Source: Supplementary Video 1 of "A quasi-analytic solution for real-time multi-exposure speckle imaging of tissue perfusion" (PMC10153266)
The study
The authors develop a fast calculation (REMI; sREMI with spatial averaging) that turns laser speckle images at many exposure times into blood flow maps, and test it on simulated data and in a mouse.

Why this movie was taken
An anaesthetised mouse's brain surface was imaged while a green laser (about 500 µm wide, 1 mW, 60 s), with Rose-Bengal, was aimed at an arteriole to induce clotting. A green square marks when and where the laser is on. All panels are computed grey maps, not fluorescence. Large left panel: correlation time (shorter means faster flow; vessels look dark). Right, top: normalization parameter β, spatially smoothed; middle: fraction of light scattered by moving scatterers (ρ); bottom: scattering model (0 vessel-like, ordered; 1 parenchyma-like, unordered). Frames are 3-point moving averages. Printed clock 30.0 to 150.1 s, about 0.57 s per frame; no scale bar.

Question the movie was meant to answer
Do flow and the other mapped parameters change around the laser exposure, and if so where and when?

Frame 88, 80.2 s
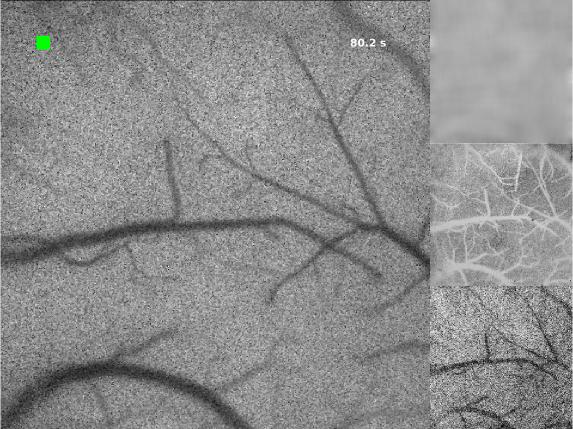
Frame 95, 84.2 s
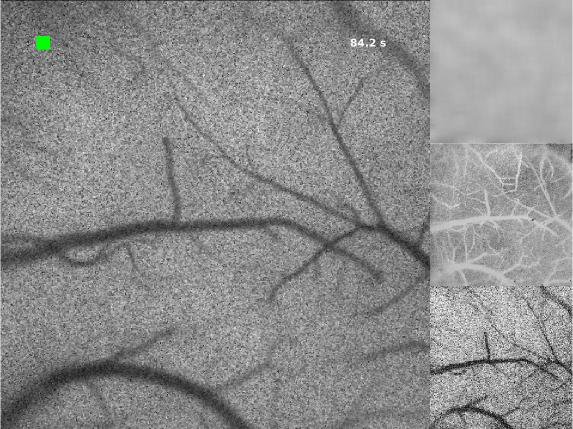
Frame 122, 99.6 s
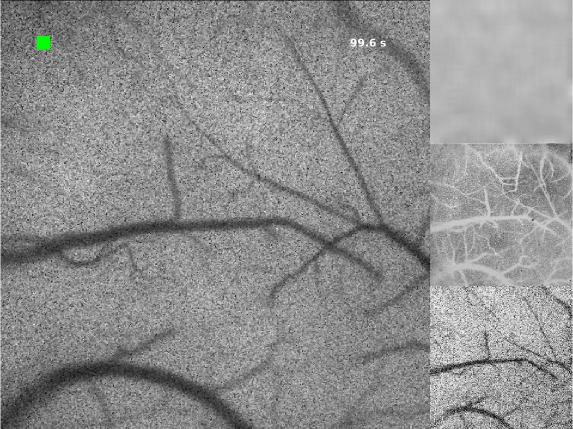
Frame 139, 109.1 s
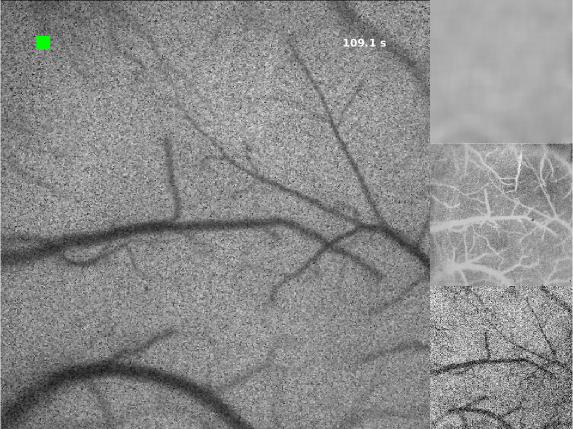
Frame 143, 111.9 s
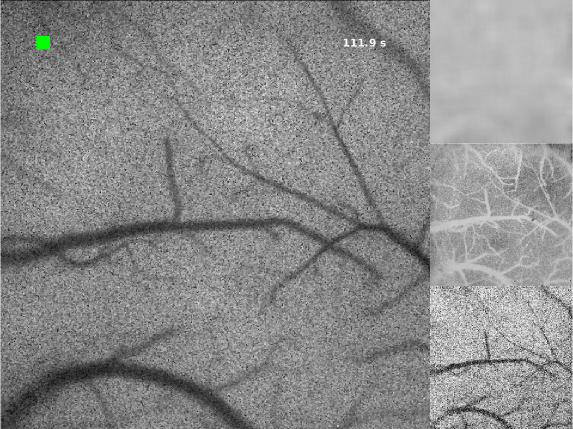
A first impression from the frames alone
Tissue ρ sinks while the ladder-like surface twigs stay bright in the same map. From about 76 s a dark ρ patch grows around the branch point, yet the short parallel twigs there remain drawn in ρ and stand out more as the tissue around them darkens (for example frames 150-156). Some neighbouring twigs have meanwhile dropped out of the correlation-time map. If surface vessels had simply stopped, their ρ should fall as well. The pattern would fit the capillary bed losing moving cells, or the tissue gaining static scattering by swelling, while slow red cells persist in the pial twigs. This separates slowed flow from lost moving scatterers. Which process acts is inference.

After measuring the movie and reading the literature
One small vessel fades while others hold
During mild laser clotting in one mouse brain, tissue under the beam lost part of the light signal that comes from moving cells, most nearby surface vessels lost less, and one stretch of one small vessel lost nearly all its contrast and was still missing in the later movie.

What cannot be tested comes first: there is one mouse, no laser-free movie, no view of single cells and no OCT. Cause is therefore inference throughout.

The ρ map shows the share of light scattered by moving scatterers. Under the beam, tissue ρ falls from 135 to 111 grey levels by frames 141-160 and recovers to 120; distant tissue does not fall. A stronger fall repeats at 2 mW.

The first reader saw twigs stay bright. Counted against distant vessels, 6 of 9 vessel segments within 20 pixels fell less than their surroundings, and none fell more. So the observation holds for a majority near the beam at 1 mW. It is not a rule. Pooled vessel pixels within 8 pixels fell as much as tissue (-22.7 against -24.2), the core arteriole gives different answers by hand and automatic tracing, and at 2 mW 5 of 9 segments within 20 pixels fell more than their surroundings.

The ladder itself is poor evidence. It lies 27-44 pixels from the centre, by my scale estimate beyond the beam's half-width. At frames 141-160 its local tissue had fallen only about 2 grey levels and the rungs as much or more. No gain appears at the cited frames 150-156; a modest one exists at 111-140.

One vessel gives the clearest split. Above the branch point its ρ is unchanged (+0.4±1.3, tissue beside it -8.7±2.1) while its correlation time lengthens, so it fades from the flow map. Below, it loses 46 and then 54 grey levels, deepening after laser off while tissue recovers. Its peak beside the arteriole goes from 178 to 122, level with the tissue, and no clear peak is present at the later 2 mW baseline. At 2 mW the upper stretch first holds, then also loses ρ. Slowed cells in one stretch and stopped cells in the other is my preferred reading, at about 60%. Very slow movement scored as static, which the authors warn of, remains possible for the lost stretch.

The paper already reports the slight ρ fall and proposes capillary blockage. Its Fig. 4 plots flow, not ρ; venule V1, probably this vessel, stays near 0.6 by single exposure but only falls to about 0.8-0.85 by the multi-exposure methods, which does not itself show a stop. Earlier work separated occluded from slowed vessels by static scattering. What is left as new is one within-vessel example. Cell line scans along it would decide.

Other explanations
Added static scattering from swelling: about 30% as a contributor to the tissue fall. For: OCT and speckle work reports it in stroke core. Against: onset within tens of seconds and partial recovery. Untested here.
Partial volume: likely adds to vessel falls near the core; cannot make a vessel fall about twice (141-160) or three times (191-210) its background.
sREMI bias scoring very slow movement as static: about 30% for the faded stretch; stated by the authors. It would lower ρ, so it does not explain stretches that hold. Slow creep rather than a full stop remains possible.
Vessel narrowing or emptying of cells in the faded stretch: about 20%, not separable here.
Smoothed β (σ 50 px) is too coarse for twig-scale change. Green light leak: patch and loss persist after laser off. Drift and saturation excluded.

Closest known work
Nearest: PMC7673709 (opened by passages), dynamic light scattering imaging of mouse MCA occlusion: static scattering rises in the stroke core and in an occluded vessel, while non-occluded vessels at about 20% of baseline flow show no such rise. Same principle. Left as new: this time course in Rose Bengal photothrombosis and the kept-then-lost split along one vessel, n = 1.
PMC10153266 (source, opened): same tissue fall and capillary explanation; no ρ by vessel.
PMC3737090 (opened by passages): OCT, capillary non-perfusion and altered tissue scattering; other model, slower.
PMC10581236 (opened by passages): targeted capillary stopping with Rose Bengal; no speckle ρ in passages read.
PMC13617215 (opened by passages): two-component speckle maps; method.
PMC6992450, PMC6062776: seen in searches, not opened. PMC10549738 (journal version) unavailable.

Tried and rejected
Ladder as evidence for slow cells: rejected (distance; no gain at the cited frames). My earlier claim that vessels near the core do not hold: narrowed, since 6 of 9 segments within 20 px hold at 1 mW although pooled pixels within 8 px do not. General rule: rejected at 2 mW, where 5 of 9 within 20 px lose. Moving front along the vessel: not shown; at 2 mW most points crossed at frames 93-102. Paths shifted by one offset to the 2 mW movie missed the vessels; those numbers (end of) were dropped and vessels picked by hand. Swelling v capillary loss: cannot be decided.

